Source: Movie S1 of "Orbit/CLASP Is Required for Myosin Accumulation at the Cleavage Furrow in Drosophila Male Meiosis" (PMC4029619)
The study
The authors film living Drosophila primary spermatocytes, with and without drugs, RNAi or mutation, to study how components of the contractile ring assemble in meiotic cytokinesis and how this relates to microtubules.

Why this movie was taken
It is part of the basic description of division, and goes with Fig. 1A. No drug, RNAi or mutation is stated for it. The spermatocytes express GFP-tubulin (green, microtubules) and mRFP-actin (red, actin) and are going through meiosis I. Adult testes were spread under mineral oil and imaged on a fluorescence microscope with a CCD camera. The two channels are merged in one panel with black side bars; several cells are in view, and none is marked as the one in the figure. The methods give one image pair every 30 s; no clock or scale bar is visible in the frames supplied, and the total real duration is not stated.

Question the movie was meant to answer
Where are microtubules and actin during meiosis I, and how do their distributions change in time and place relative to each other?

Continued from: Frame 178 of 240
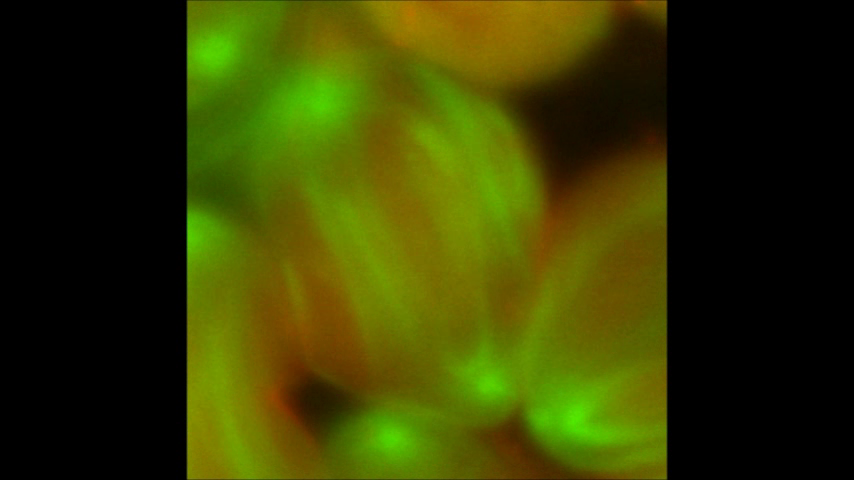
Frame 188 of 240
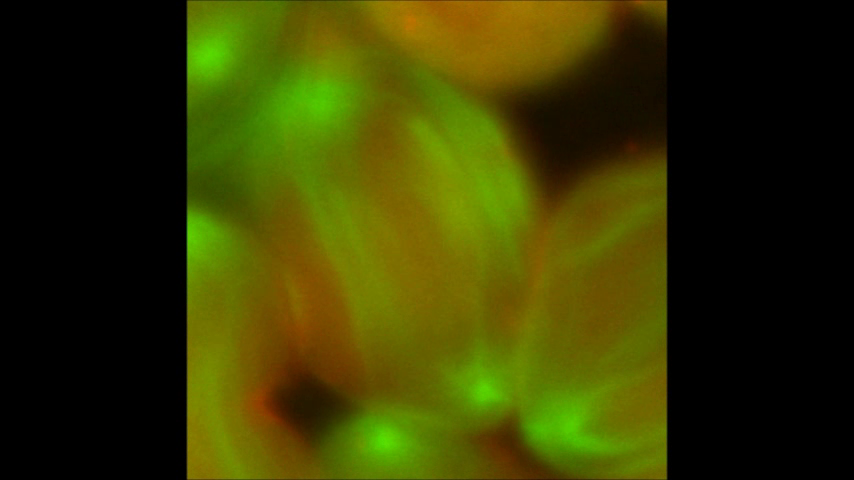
The upper cell's spindle seems to pause in elongation as actin gathers at its free equatorial margin. Its poles separate by no more than about 1–2%, after the steady earlier lengthening. mRFP-actin on the broad side condenses into a distinct short focus outside the peripheral bundles, slightly poleward of mid-spindle. No cell touches this margin, so this is the clearest sign so far of ring actin in this cell. The margin moves slightly inward and flattens, without a clear notch.

Inside it, the inner microtubule strand gradually lengthens and curves toward the outer bundle, so the two now converge near the equator. Overlapping plus ends being bundled by kinesin motors could do this. The interior bundle softens and spreads, so it has not yet compacted into a clear midzone. Across the cell, actin becomes plainer along the shared border as the microtubule strip there dims, though tubulin fading may simply unmask it.

The lower-left cell's furrow deepens, with bright actin at its tip and its microtubule bundle bowing around it, so that cell is cleaving earlier.

The right-hand neighbour reveals a separate bundle inside its cortex as its flank array softens, probably a focal change. The thin actin line at its contact with the upper cell lies nearer the pole than the equator, so it is probably ordinary contact cortex.

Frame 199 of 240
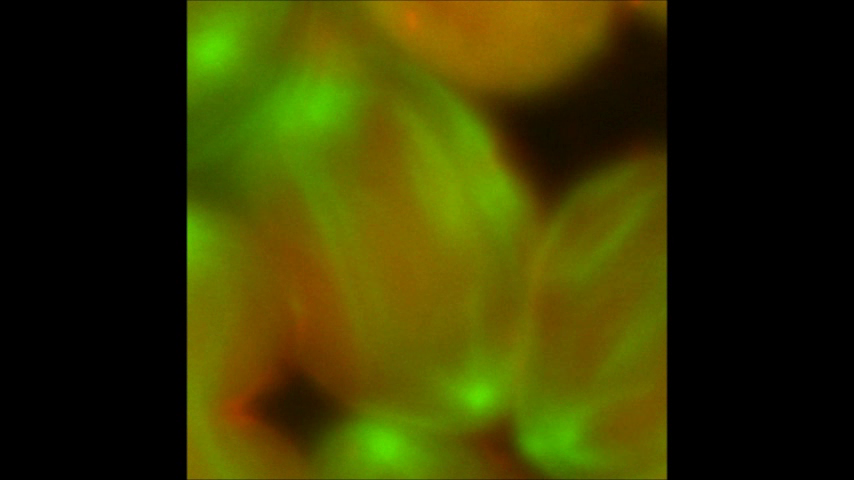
The upper cell starts to indent at its actin focus while its spindle stops elongating. At the free broad margin, the mRFP-actin focus brightens into a compact point and the margin bends inward there as a shallow angle. The distance from this point to the actin on the opposite border falls by about 5–6%, as early ring tension would produce. Pole separation changes by no more than about 1%, extending the pause.

Beneath the margin, the inner microtubule strand thickens into a blunt-ended bundle and the outer one condenses beside the cortex; both heavy ends lie close to midway between the poles. Bundled plus ends, stabilised by crosslinkers and gathered by kinesin motors, would produce this, although the interior bundle fades, so defocus contributes. Across the cell, the microtubule strip dwindles to a faint remnant within broad actin signal, where no narrow ring is resolved.

The lower-left cell's furrow cuts further in, with actin concentrated at its sharp tip. The right-hand neighbour's inner bundle sharpens and stays detached from its visible pole, perhaps forming similar equatorial bundles.

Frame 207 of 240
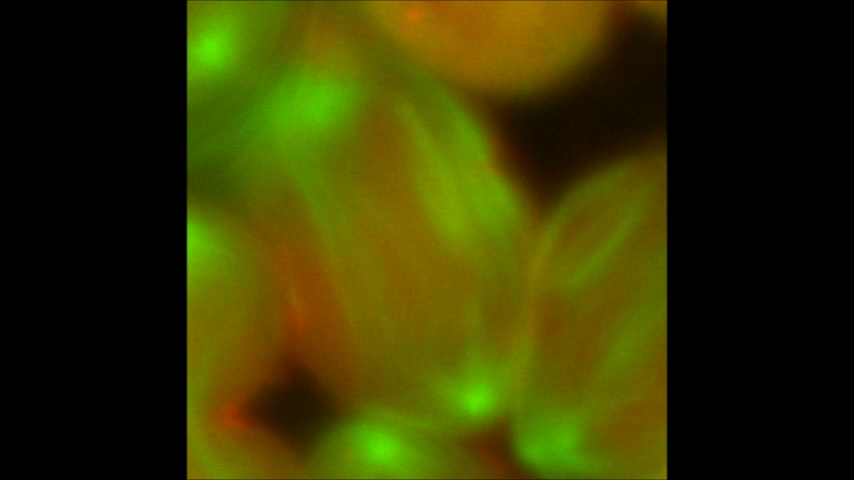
The upper cell's ring actin is now seen on both sides of its equator while the spindle holds its length, changing by about 1%. On the side opposite the broad array, mRFP-actin draws into a more distinct thin streak along the cell edge, almost midway between the poles, with a trace of microtubule strip still beside it. A ring seen edge-on would look like this if Rho-driven actin assembly is under way. However, the streak sharpens in one recorded image, together with the right-hand neighbour's inner bundle, so focus may contribute, and the adjoining cell's cortex could supply some of the signal.

At the broad side, the actin focus stays at the shallow angle in the margin, and the two actin sites come another 4–5% closer. The angle sits slightly poleward of the midpoint, but it carries a persistent actin focus and moves inward, so an early furrow explains it better than a bundle bulging against the membrane. The inner strand resolves further toward the upper pole and lies closer to the outer bundle, which looks broader and less compact than before.

The lower-left cell continues to cleave and its upper half begins to round.

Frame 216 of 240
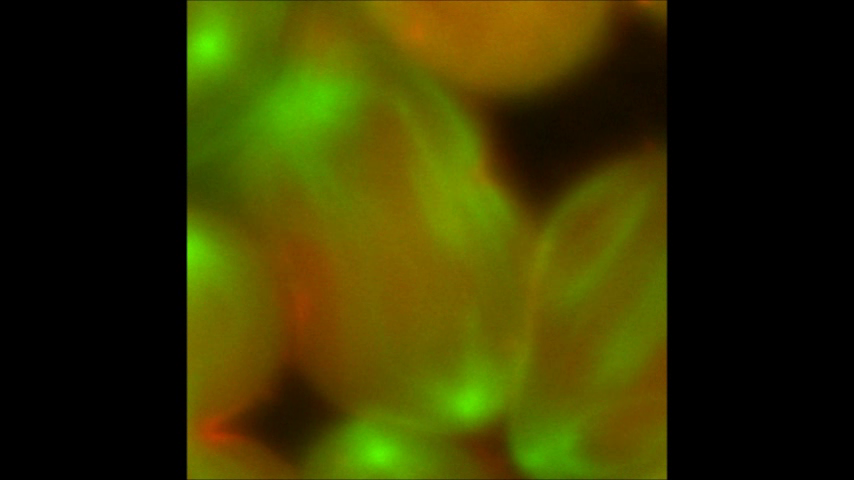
The upper cell is constricting: its actin-lined furrow deepens while the spindle holds its length. At the broad side the angle in the margin sharpens into a clear notch edged by mRFP-actin. The outer microtubule bundle bends inward beside it, and the inner and outer bundles merge into a softer mass. Across the cell, the actin streak persists near mid-spindle and shifts inward against the drift, as the last trace of its microtubule strip disappears. Notch and streak come roughly 8% closer, as expected if Rho-activated myosin is tightening a ring seen in cross-section.

The notch still lies somewhat poleward of the midpoint. The lower-left neighbour also presses toward the streak as its own dividing half rounds up, and could push that side in; fading spindle fibres suggest some defocus. That neighbour's furrow is now deep, with its actin-rich tip nearing the edge of view.

On the upper cell's free side, ring actin became detectable only after peripheral microtubules had bundled there.

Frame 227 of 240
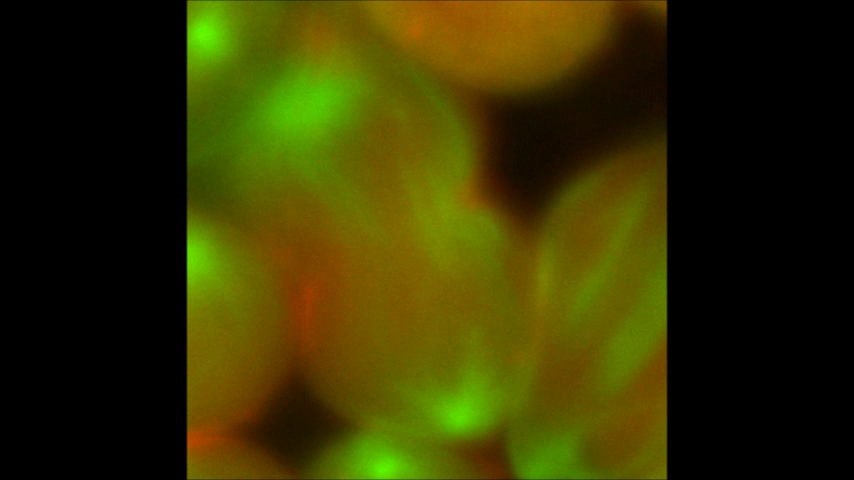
The upper cell keeps cleaving: its furrow deepens over successive images while spindle length changes by only 1–2%. The broad-side notch moves inward, still lined by mRFP-actin, and the membrane rounds outward on both sides as two future daughter halves take shape. Across the cell, actin tightens into a thinner, sharper line near mid-spindle. The two sites come about 14% closer, more than before, as expected if myosin is constricting one ring seen in cross-section. The lower-left neighbour's rounded half, sealed off behind its own actin-rich furrow at the edge of view, could push its side inward, but cannot readily explain the notch, which faces open space.

The outer microtubule bundle bends inward with the furrow, so peripheral fibres are probably being drawn toward the interior bundles as the ring closes; in fly spermatocytes the two sets coalesce as ingression begins [PMC8870657]. Individual strands dim, through disassembly or defocus, and no compact midzone is resolved.

The right-hand neighbour's two inner bundles straighten and sharpen roughly in parallel, but it shows no furrow, consistent with a slightly earlier stage.

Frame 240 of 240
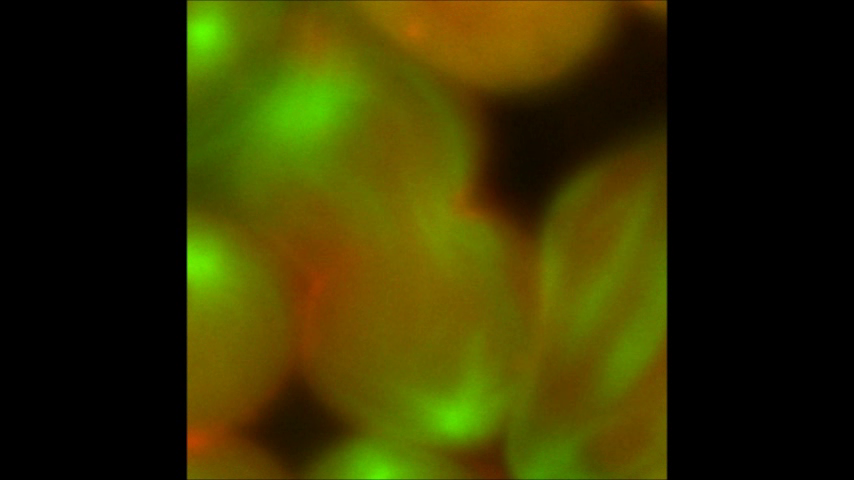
The upper cell keeps constricting, and its spindle still holds its length to within about 1%. The notch moves further inward and its mRFP-actin lining becomes a sharper cusp. Across the cell, the actin streak also shifts inward, against the drift, and its upper part tilts over the shoulder of the lower daughter half as that membrane rounds. The two sites come roughly 12–15% closer and now lie almost directly opposite each other. This strengthens the case for a single myosin-driven ring seen in cross-section, although the lower-left neighbour's rounded half still touches the streak side.

The outer and inner microtubule bundles soften into one narrower tract beside the notch, as expected if ingression gathers peripheral fibres toward the interior. The streak also broadens and dims, so some defocus is likely. The right-hand neighbour keeps its parallel bundles without a furrow.

The movie ends before closure is seen. In both the upper and the lower-left cell, microtubules bundled at mid-cell before actin was detectable at the free equatorial margin, and actin then marked the ingressing furrow. The order alone does not prove that the microtubules caused it, and actin on the shared border cannot be dated or assigned as surely.

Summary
Spermatocyte centrosomes organise a bipolar spindle. Its microtubules help select where Rho-driven actin and myosin build a contractile ring, a mechanism known from other work. Each recorded image is held for four or five frames; if none was skipped, the 50 or so images at 30 s span about 25 minutes.

From frame 1 to about 95, the upper cell keeps a bipolar spindle, with bundles around tubulin-poor space probably holding unlabelled chromosomes. Its projected pole separation rises by about 18% by frame 49, perhaps partly by tilting, then changes little. From about 95 to 178 it lengthens steadily by nearly 40%, as expected in anaphase B, and then almost stops.

Its peripheral microtubules become plainer from 81–95 and converge at one side of the equator by 110–119. Actin appears at that free margin from about 163–178, is distinct by 188, and the margin indents there by 192–199. The furrow then narrows the equator to roughly 60% of its width by 240. The lower-left cell runs ahead: parallel mid-cell bundles from 60–75 and an actin-lined furrow from about 164–171. Closure is not seen.

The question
The movie answers this in two cells. GFP-tubulin begins at the poles, spindle fibres and cortex, then forms peripheral equatorial bundles and probable interior ones. Diffuse mRFP-actin first fills the spindle region and thins in a layer around it, while thin lines mark cell contacts near the poles. As anaphase bundles form, actin is dimmest where tubulin is densest. Actin then concentrates at the free equatorial margin, just outside the bundles, and lines the furrow. Thus bundling precedes detectable ring actin on the free side of both cells.

On the border the two cells share, an actin patch is present by about 119 and sharpens by 126–149, but it may be contact cortex or belong to either cell. The ring is seen only in cross-section, and order alone does not show that microtubules recruit actin.

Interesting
1. The upper cell's spindle stops lengthening as ring actin becomes distinct, and about 40% narrowing follows with only 2–3% more lengthening. The indentation comes roughly 10 minutes after fast lengthening starts, against 6.6 minutes from the start of anaphase elongation in other spermatocytes [PMC4631508]. Elongation and constriction may be largely separate phases. Moderately sure; three-dimensional centrosome tracking with a chromosome marker would exclude spindle tilt.

2. Peripheral bundles bend inward and seem to merge with interior ones as the furrow deepens, as described for fly spermatocytes [PMC8870657]. The ring may sweep peripheral fibres into the central spindle. Moderately sure of the bending, less of merging. Photoactivated tubulin on peripheral bundles, followed in optical sections, would test whether they move inward or are replaced.

3. The spindle axis turns by roughly 40 degrees over the movie, and the dividing cell ends elongated along it. Astral pulling could rotate the spindle, or the whole cell could roll among its neighbours. Low confidence in the cause; tracking cortical landmarks would separate these, and laser-cutting astral fibres or disrupting dynein would test pulling.

